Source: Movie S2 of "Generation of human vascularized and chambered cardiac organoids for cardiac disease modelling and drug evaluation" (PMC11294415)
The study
The authors build cardiac organoids from human induced pluripotent stem cells (hiPSCs). Cell aggregates are first steered towards a vascular fate, then each is enveloped with 100,000 cardiomyocytes differentiated separately from hiPSCs and cultured with VEGFA and FGF2. The organoids are then tested as models for cardiac injury and drug effects.

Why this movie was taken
It is part of the basic description of the organoids in long-term culture. It shows one representative organoid after 8 weeks in culture, the longest time tested; no injury or drug treatment is mentioned. It appears to be a single transmitted-light (brightfield) view with no fluorescent marker, so colours do not report any molecule. The frames carry no labels other than a scale bar marked '100 像素' (100 pixels), which gives no physical size. There are 239 frames (about 216 distinct), 800 by 600 pixels. No clock is printed, and the frame interval, playback speed and magnification are not stated.

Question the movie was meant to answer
What activity, if any, does an organoid show after 8 weeks in culture?

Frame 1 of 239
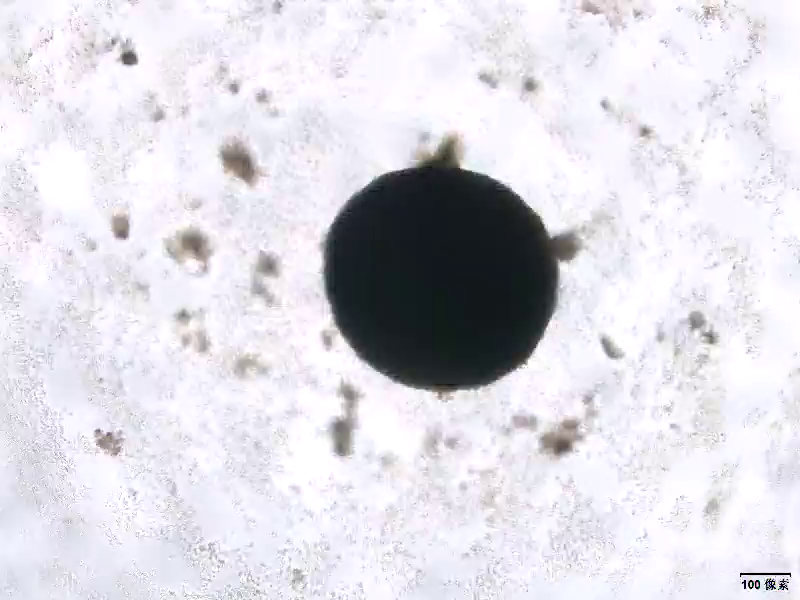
The organoid is a compact ball of human cardiac tissue, built from a vascular-directed core and an envelope of separately made cardiomyocytes, though eight weeks of culture may have remixed those layers. In working cardiomyocytes, a spontaneous action potential opens L-type calcium channels, the entering calcium releases more from the sarcoplasmic reticulum, and myosin pulls on actin until the calcium is pumped away. hiPSC-derived cardiomyocytes are typically immature enough to pace themselves, and gap junctions can spread each impulse so that a whole aggregate shortens together. VEGFA and FGF2 support the endothelial cells, which do not themselves drive a beat. The movie asks whether this excitation and contraction machinery still works at eight weeks.

At this moment the cells hold together as one nearly round body with a smooth, continuous margin, which argues against gross disintegration. The tissue is too thick and dense to pass light, so its layers, any vessels and any dying core are hidden; opacity alone does not mean necrosis. Small tufts cling to the surface and loose clumps lie around it, probably shed cells and debris. A single frame cannot show whether the organoid is contracted, relaxed or quiescent; rhythmic movement of the margin and attached tufts would reveal beating.

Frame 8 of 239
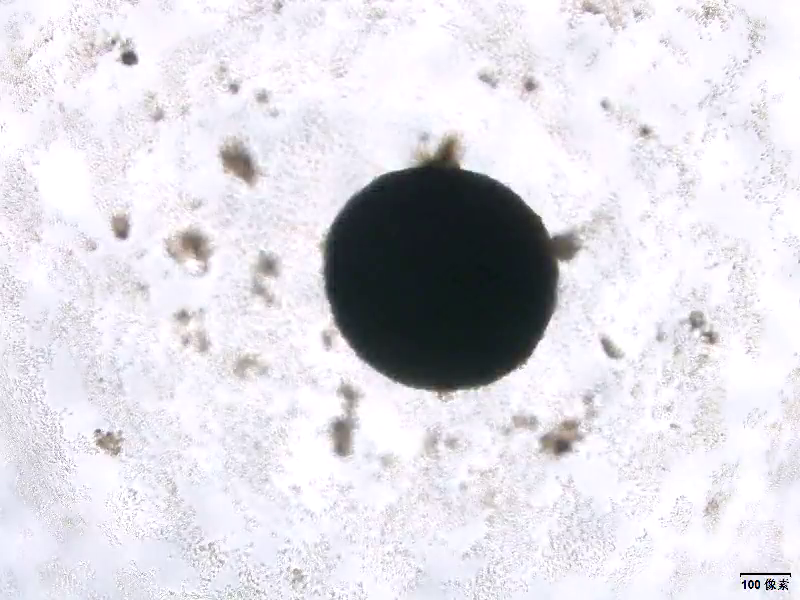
The organoid stays mechanically still over these frames: its margin keeps the same outline and the attached tufts hold their positions against the loose clumps nearby, so no contraction large enough to move the surface has occurred. The slightly crisper surroundings come from the video's compression settling, not from the tissue.

This stillness does not yet mean that the cardiomyocytes are silent. If the movie was recorded near ordinary video rate, which is not stated, the interval lasts only a fraction of a second and could fit within the rest between beats. In other hiPSC-derived cardiac tissues, cells commonly beat about once every second or two; between beats, calcium is low and pacemaker currents slowly bring the membrane back to threshold. A beat too weak to deform this thick ball, or a quiescent tissue, would look the same here.

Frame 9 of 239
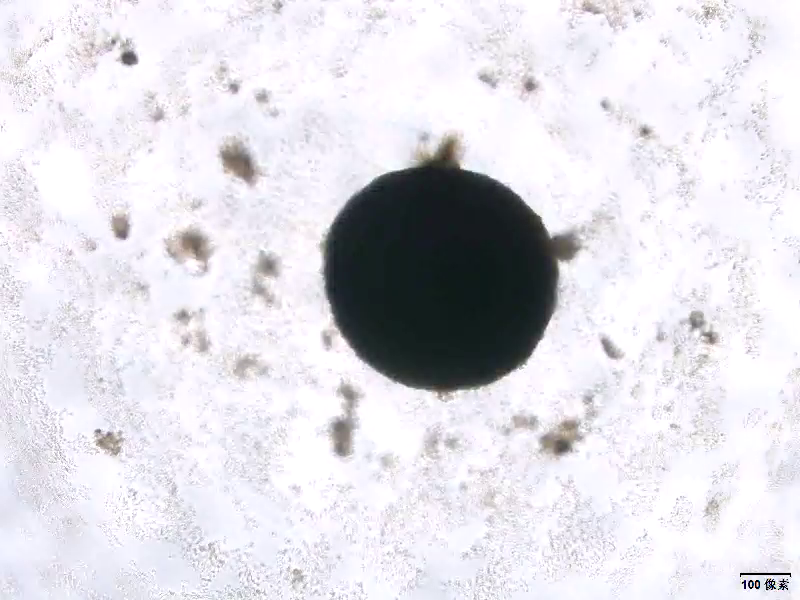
The organoid remains mechanically at rest: from one frame to the next its margin and the attached tufts hold the same position relative to the loose clumps beside them, so the tissue has neither shortened nor relaxed measurably. The slight softening of the surrounding texture is recompression, not movement of cells or medium.

A single frame step adds little evidence. It is still compatible with cardiomyocytes resting between beats, with contraction too weak or too local to move the surface, or with a quiescent tissue. A coordinated beat, if one comes, should shift the margin and tufts together and then return them as calcium is cleared and the cells relax.

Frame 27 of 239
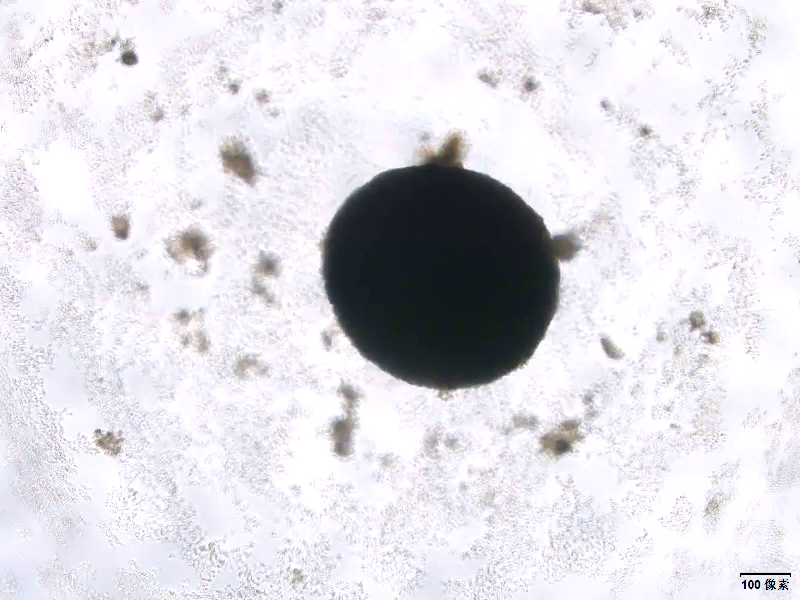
The organoid probably begins to contract at the end of this interval. Its outline holds through most of these frames, then changes abruptly in the last few: the flank facing the paired loose clumps flattens, the side below the lateral tuft bulges slightly, and the tuft on top shifts a little with the surface. The loose clumps stay put, so stage movement or flow is a poor explanation.

Tissue volume hardly changes during a beat, so shortening along one axis should push the surface out elsewhere. This uneven deformation therefore suggests that many cardiomyocytes are pulling together, but not equally in every direction. Calcium release and cross-bridge cycling would produce such a sudden onset, whereas growth or slow remodelling would not. The preceding stillness now looks more like rest between beats than lasting quiescence. The shift is small, and recovery and repetition have not yet been seen, so rhythm remains unproven.

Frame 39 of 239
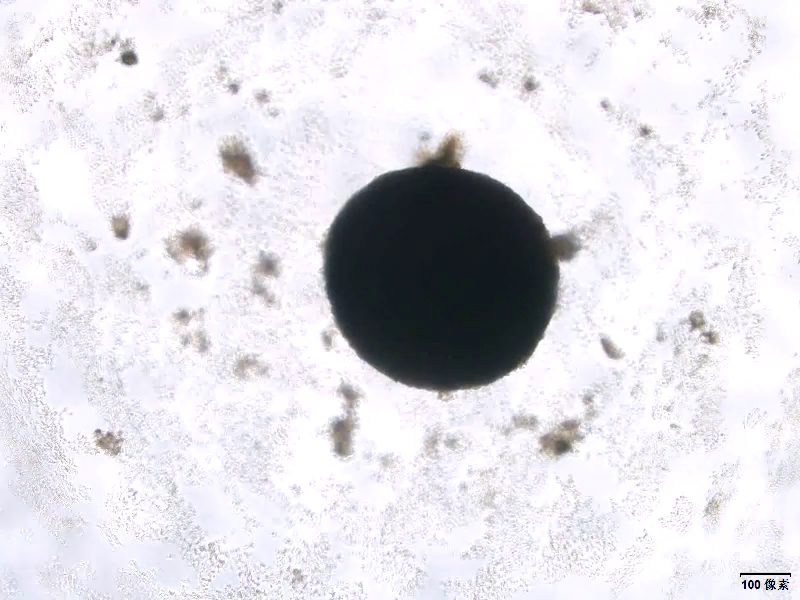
The organoid completes its contraction and then relaxes, turning the sudden deformation into a nearly full beat. The flank facing the paired clumps keeps flattening to about frame 29, by about 2 percent of the body's width, and the tissue holds that shape to about frame 32. The shoulder opposite that flank then recoils first. The side below the lateral tuft briefly bulges further, to its greatest extent near frame 35, before it draws back as the flank fills out. By frame 39 the flank has regained about four-fifths of its resting position. The loose clumps have stayed in place, which strengthens the case for a beat over drift or slow remodelling. The lateral tuft also hardly moves, so it is probably not firmly attached.

Underneath, the cardiomyocytes are probably pumping calcium back into the sarcoplasmic reticulum through SERCA and expelling some by sodium–calcium exchange. As calcium leaves troponin, cross-bridges detach, and stretched titin and matrix can help restore shape. The surface does not simply retrace its path, which suggests that regions let go at different times or that the body rocks. The return is more gradual than the onset; calcium handling could set that pace, though this movie cannot show it. A second cycle is needed for rhythm.

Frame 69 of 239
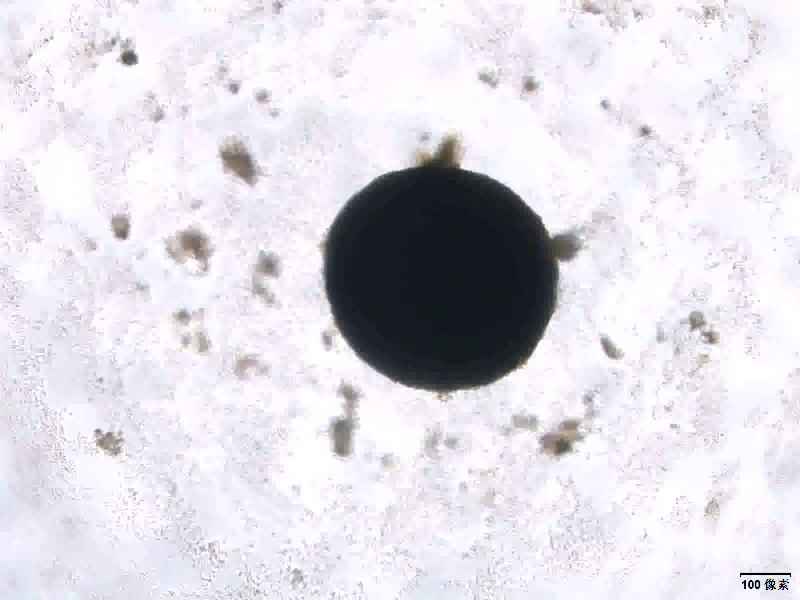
The organoid finishes the last, slow part of its recoil and returns to mechanical rest. The flank facing the paired clumps still has nearly a fifth of its displacement to recover at the start; it creeps back until about frame 55 to 60, after which the margin holds its rounded outline against the loose clumps. The beat has left no lasting deformation, which fits elastic recoil rather than remodelling. This late creep could come from residual calcium being cleared or from viscous tissue settling.

The quiet phase already outlasts the fast contraction and recovery. No second beat has appeared more than 40 frames after the first began, which would be roughly a second and a half at ordinary video rate, though the true rate is unknown. The cardiomyocytes are probably in diastole, with cytosolic calcium low and few cross-bridges engaged. In other hiPSC-derived cardiomyocytes, weak inward-rectifier potassium current and the funny current let the membrane drift back toward threshold (PMC8235371). This movie cannot show that drift, so slow pacing, irregular firing and a pause all remain possible until another contraction appears.

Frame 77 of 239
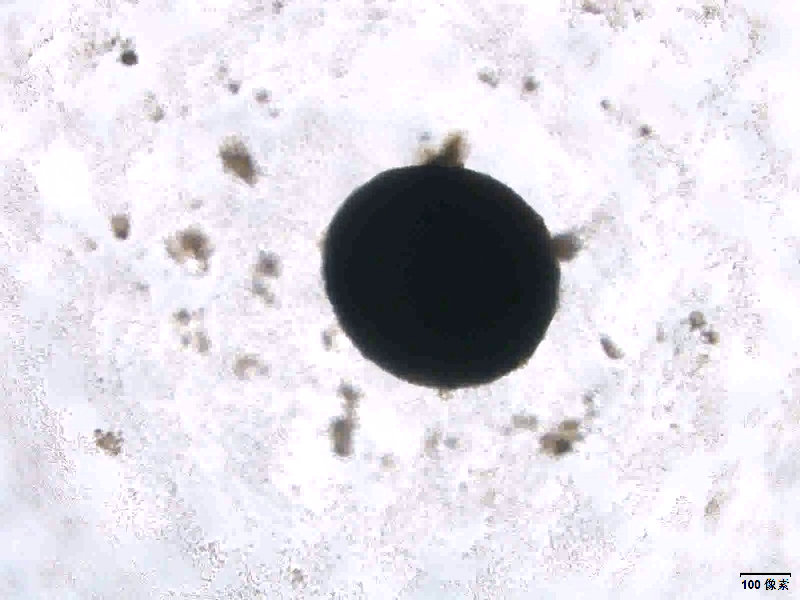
The organoid starts a second contraction, which makes spontaneous, repeated beating the best reading. It stays at rest until about frame 74; then, within two or three frames, the flank facing the paired loose clumps flattens, the side below the lateral tuft bulges outward and the top tuft shifts with the surface. The loose clumps again hold still, so the force comes from the tissue.

The deformation matches the first beat in place and direction. That repeatability suggests the same cardiomyocyte layout is being recruited each time, probably by one dominant pacemaking region whose impulse spreads through gap junctions, although the outline cannot show where excitation starts. The long rest was therefore diastole: some cells probably drifted back to threshold and triggered a new round of calcium release.

The two onsets are about 50 frames apart, or nearly two seconds if the video plays in real time at an ordinary rate. One interval gives a spacing, not yet proof of a regular rhythm.

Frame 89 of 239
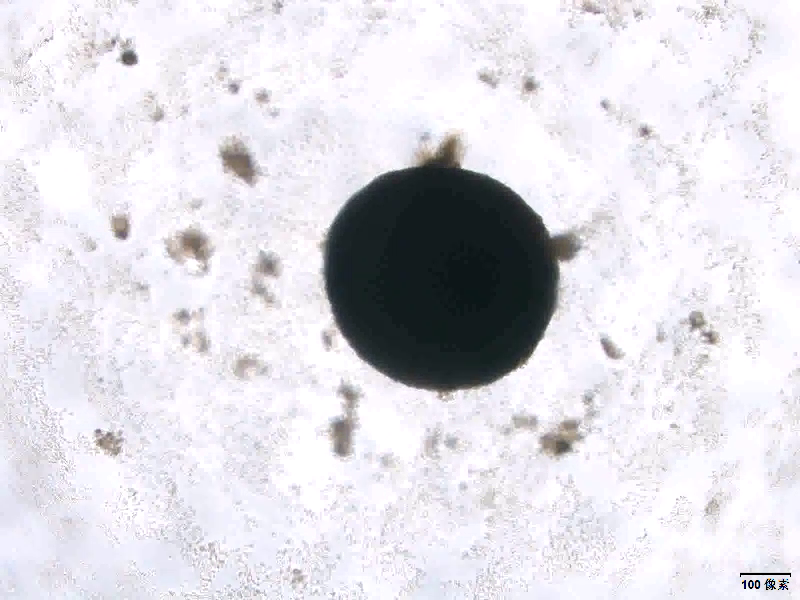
The organoid reaches the peak of its second contraction and then relaxes, completing another full beat. The flank facing the paired loose clumps goes on flattening until about frame 79, holds to about frame 82, then fills out over about seven frames. As in the first beat, the opposite shoulder recoils first, and the side below the lateral tuft bulges a little further, to a maximum near frame 85, before drawing back. By the end the body is close to its rounder resting shape, while the loose clumps have not moved. The slightly paler interior in the last frame is recompression, not thinning of the tissue.

This recovery again takes longer than the contraction, which runs its course in four or five frames, so the fast-on, slower-off pattern has now repeated. Activation is probably fast because the impulse spreads quickly and calcium release is abrupt; relaxation must wait for calcium removal, cross-bridge detachment and elastic recoil. The uneven order of recoil has also repeated, so it probably reflects a fixed feature of this tissue or of how it rests on the dish. Regular timing still needs a third onset.

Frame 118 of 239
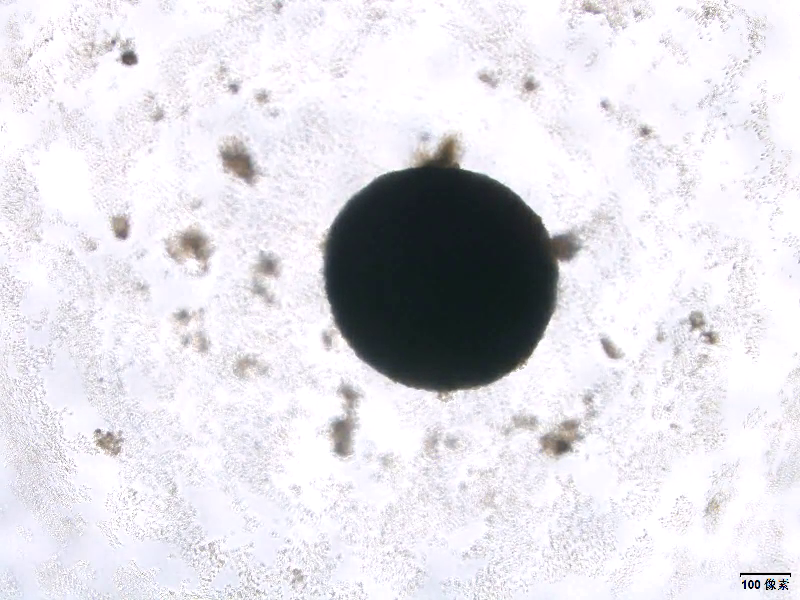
The organoid has finished relaxing and stays in mechanical rest, so its cardiomyocytes are probably in diastole again. Through frame 118 the margin keeps its rounded shape and both attached tufts hold their places against the loose clumps, with no clear flattening or bulging. A beat like the first two, with its slow recovery, would be hard to miss in this stretch, so the tissue has not fired an obvious extra or early contraction.

The rest has now reached about 43 frames after the second onset, close to the roughly 50-frame spacing of the first two. That is what one dominant pacemaking region would give if its cells need a similar time to drift back to threshold, but slowing or a pause would look the same so far. If the rhythm is regular, the next contraction should begin near frame 125; a clearly later one would point to irregular pacing or failed conduction.

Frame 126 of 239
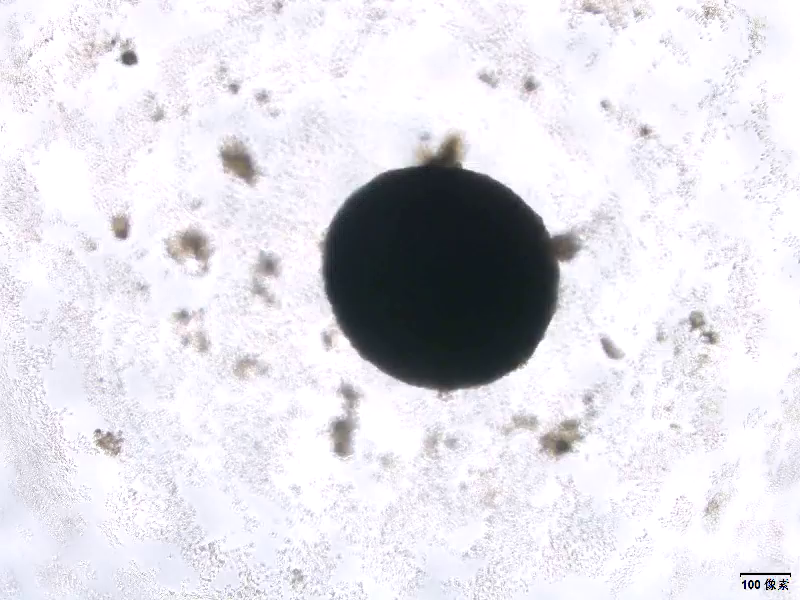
The organoid starts its third contraction right on schedule. It stays in diastole through frame 124; the flank facing the paired loose clumps begins to flatten at frame 125 and does so clearly at frame 126, when the side below the lateral tuft pushes outward slightly and the top tuft shifts with the surface, while the loose clumps hold still. The picture is also recompressed at frame 126, but that would not reproduce the same directional deformation as the first two beats.

The two onset intervals are now each about 50 frames, which supports a regular rhythm. A single dominant pacemaking region that takes a similar time to reach threshold each cycle is the simplest explanation, and the repeated pattern suggests that its impulse still recruits much the same cardiomyocytes. The earlier possibilities of a pause or marked slowing now look unlikely here. Only the onset is visible so far, so the beat's peak and relaxation remain to be seen.

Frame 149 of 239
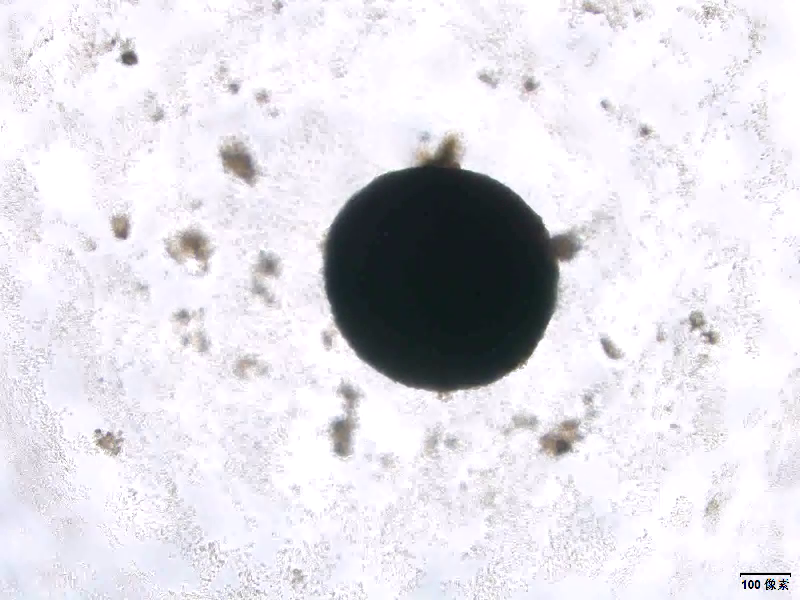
The organoid completes its third beat and returns to diastole, confirming that the change at frame 126 was a real contraction. The flank facing the paired loose clumps is flattest at about frames 129 to 132. The opposite shoulder then recoils first, while the side below the lateral tuft pushes out further to a maximum near frame 135 before drawing back over the next few frames. Meanwhile the flank fills out and the top tuft settles with the surface. By frames 145 to 149 the body is rounder and nearly still, while the loose clumps have kept their places.

The brief hold probably reflects cross-bridges still cycling while calcium remains raised; the slower return fits calcium removal followed by elastic recoil. Three beats have now deformed the tissue in much the same way and left no obvious residual change, so the contractile layout and its mechanical coupling seem stable over this short recording. The outline cannot show whether every cardiomyocyte takes part. If pacing holds, the fourth beat should begin near frame 175.

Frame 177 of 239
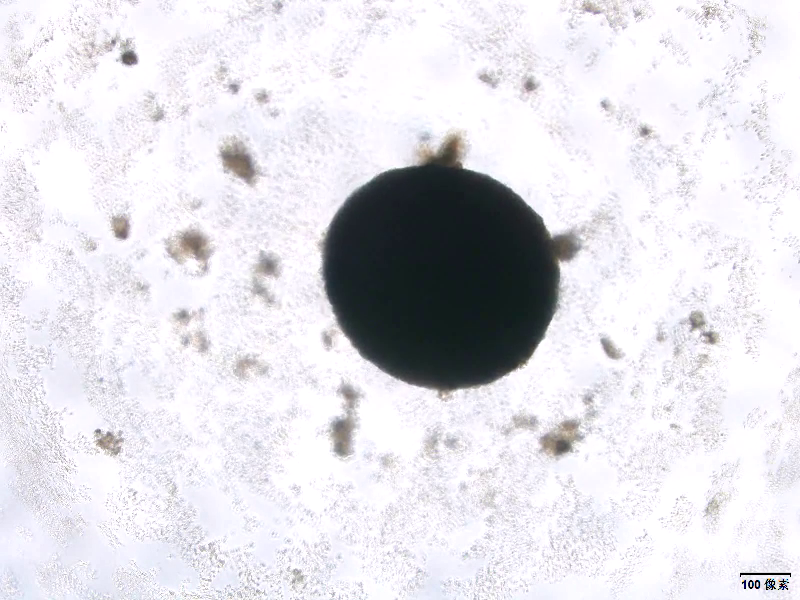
The organoid begins its fourth contraction on time, so its pacing has held for another cycle. It stays in diastole through frame 172, rounded and with both tufts in place. By frame 177 the flank facing the paired loose clumps has flattened, the side below the lateral tuft pushes outward and the top tuft has moved with the surface, while the loose clumps stay still. The onset therefore falls between these frames, bracketing the predicted frame 175.

Three successive intervals of about 50 frames strengthen the case for one dominant pacemaking region, probably reaching threshold after a similar diastolic drift each time. If playback is real time at 25 to 30 frames per second, that is roughly 30 to 36 beats per minute. The familiar deformation suggests that the impulse again recruits much the same coupled cardiomyocytes, with no obvious skipped or extra beat between. Relaxation has yet to be seen.

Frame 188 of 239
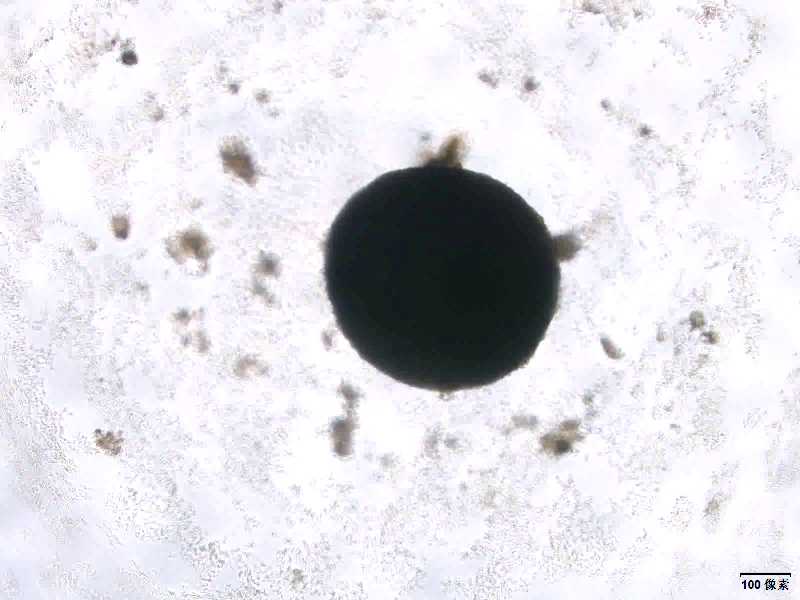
The organoid finishes its fourth contraction and is well into relaxation by frame 188. The flank facing the paired clumps keeps flattening to about frame 179 and holds to about frame 182. From frame 183 the top shoulder settles back first, with the top tuft following, and the lower margin eases outward. The side below the lateral tuft bulges further, to a maximum near frames 185 to 186, and has started to draw back by frame 188, when the flank has recovered rather more than half of its displacement. The loose clumps stay in place.

This slow phase fits falling cytosolic calcium and cross-bridges letting go while stretched tissue recoils. The same uneven order appeared in the earlier beats. It probably reflects local differences in cardiomyocyte alignment, stiffness or attachment, regions relaxing at slightly different times, or a rocking of the whole body; the outline cannot tell these apart. Four cycles now share a fast onset, short hold and slower recovery, with no sign of an early extra beat. Regular pacing would place the next onset near frame 225.

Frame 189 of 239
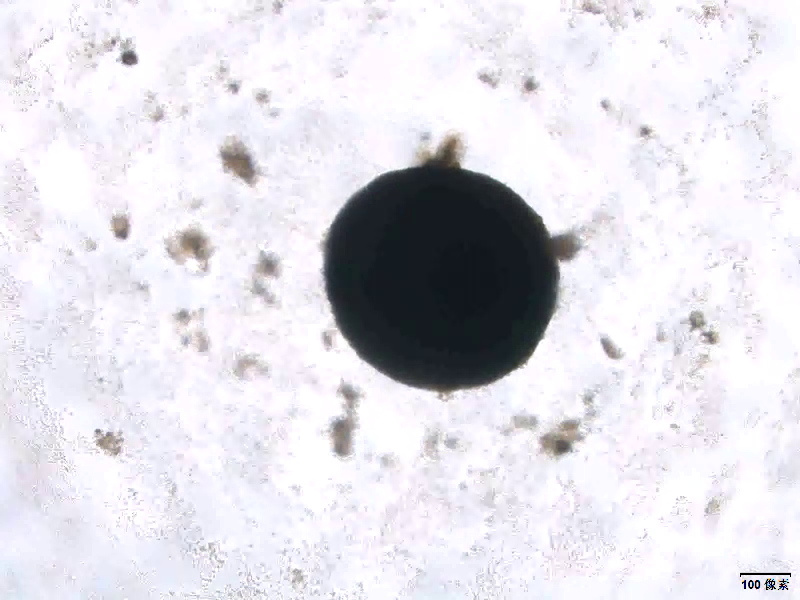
The organoid continues to relax in this single step. The flank facing the paired clumps fills out a little more and the side below the lateral tuft draws in, leaving the body close to its rounder resting shape while the loose clumps stay put. About four-fifths of the flank's displacement has now been recovered, so the cardiomyocytes are probably late in relaxation, with most of the calcium already cleared. Nothing suggests an early extra beat.

The picture is recompressed here, and the step is larger than those just before it. Some of this recoil probably happened slightly earlier and appears only with the refresh, so the true pace from frame to frame is uncertain. The direction, back toward rest all round the margin, fits the earlier recoveries. Whether relaxation is complete remains unsettled, and the next regular onset is still expected near frame 225.

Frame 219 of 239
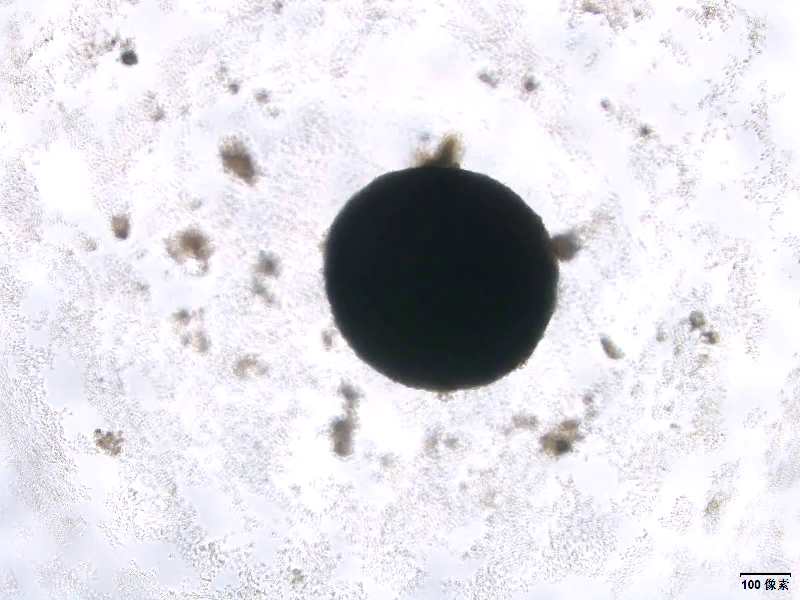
The organoid finishes the slow tail of its fourth recovery and then rests, so its cardiomyocytes are probably back in diastole. The flank facing the paired clumps still has about a fifth of its displacement to recover at the start; it creeps back to under a tenth by about frame 204 and is at rest by frame 219, with its margin and the tufts steady against the loose clumps. The fast recoil was therefore largely over by frame 189, and a slower phase followed, as after the first beat. Residual calcium clearance or viscous tissue could each produce such a tail.

No clear extra or early contraction appears. The rest now extends to about 44 frames after the fourth onset near frame 175, as it did late in the earlier cycles. Underneath, calcium is probably low and pacemaking cells are drifting toward threshold, though the outline cannot show this electrical phase. Because the fourth onset was only bracketed to frames 172 to 177, the next one should fall at roughly frames 222 to 227 if pacing holds.

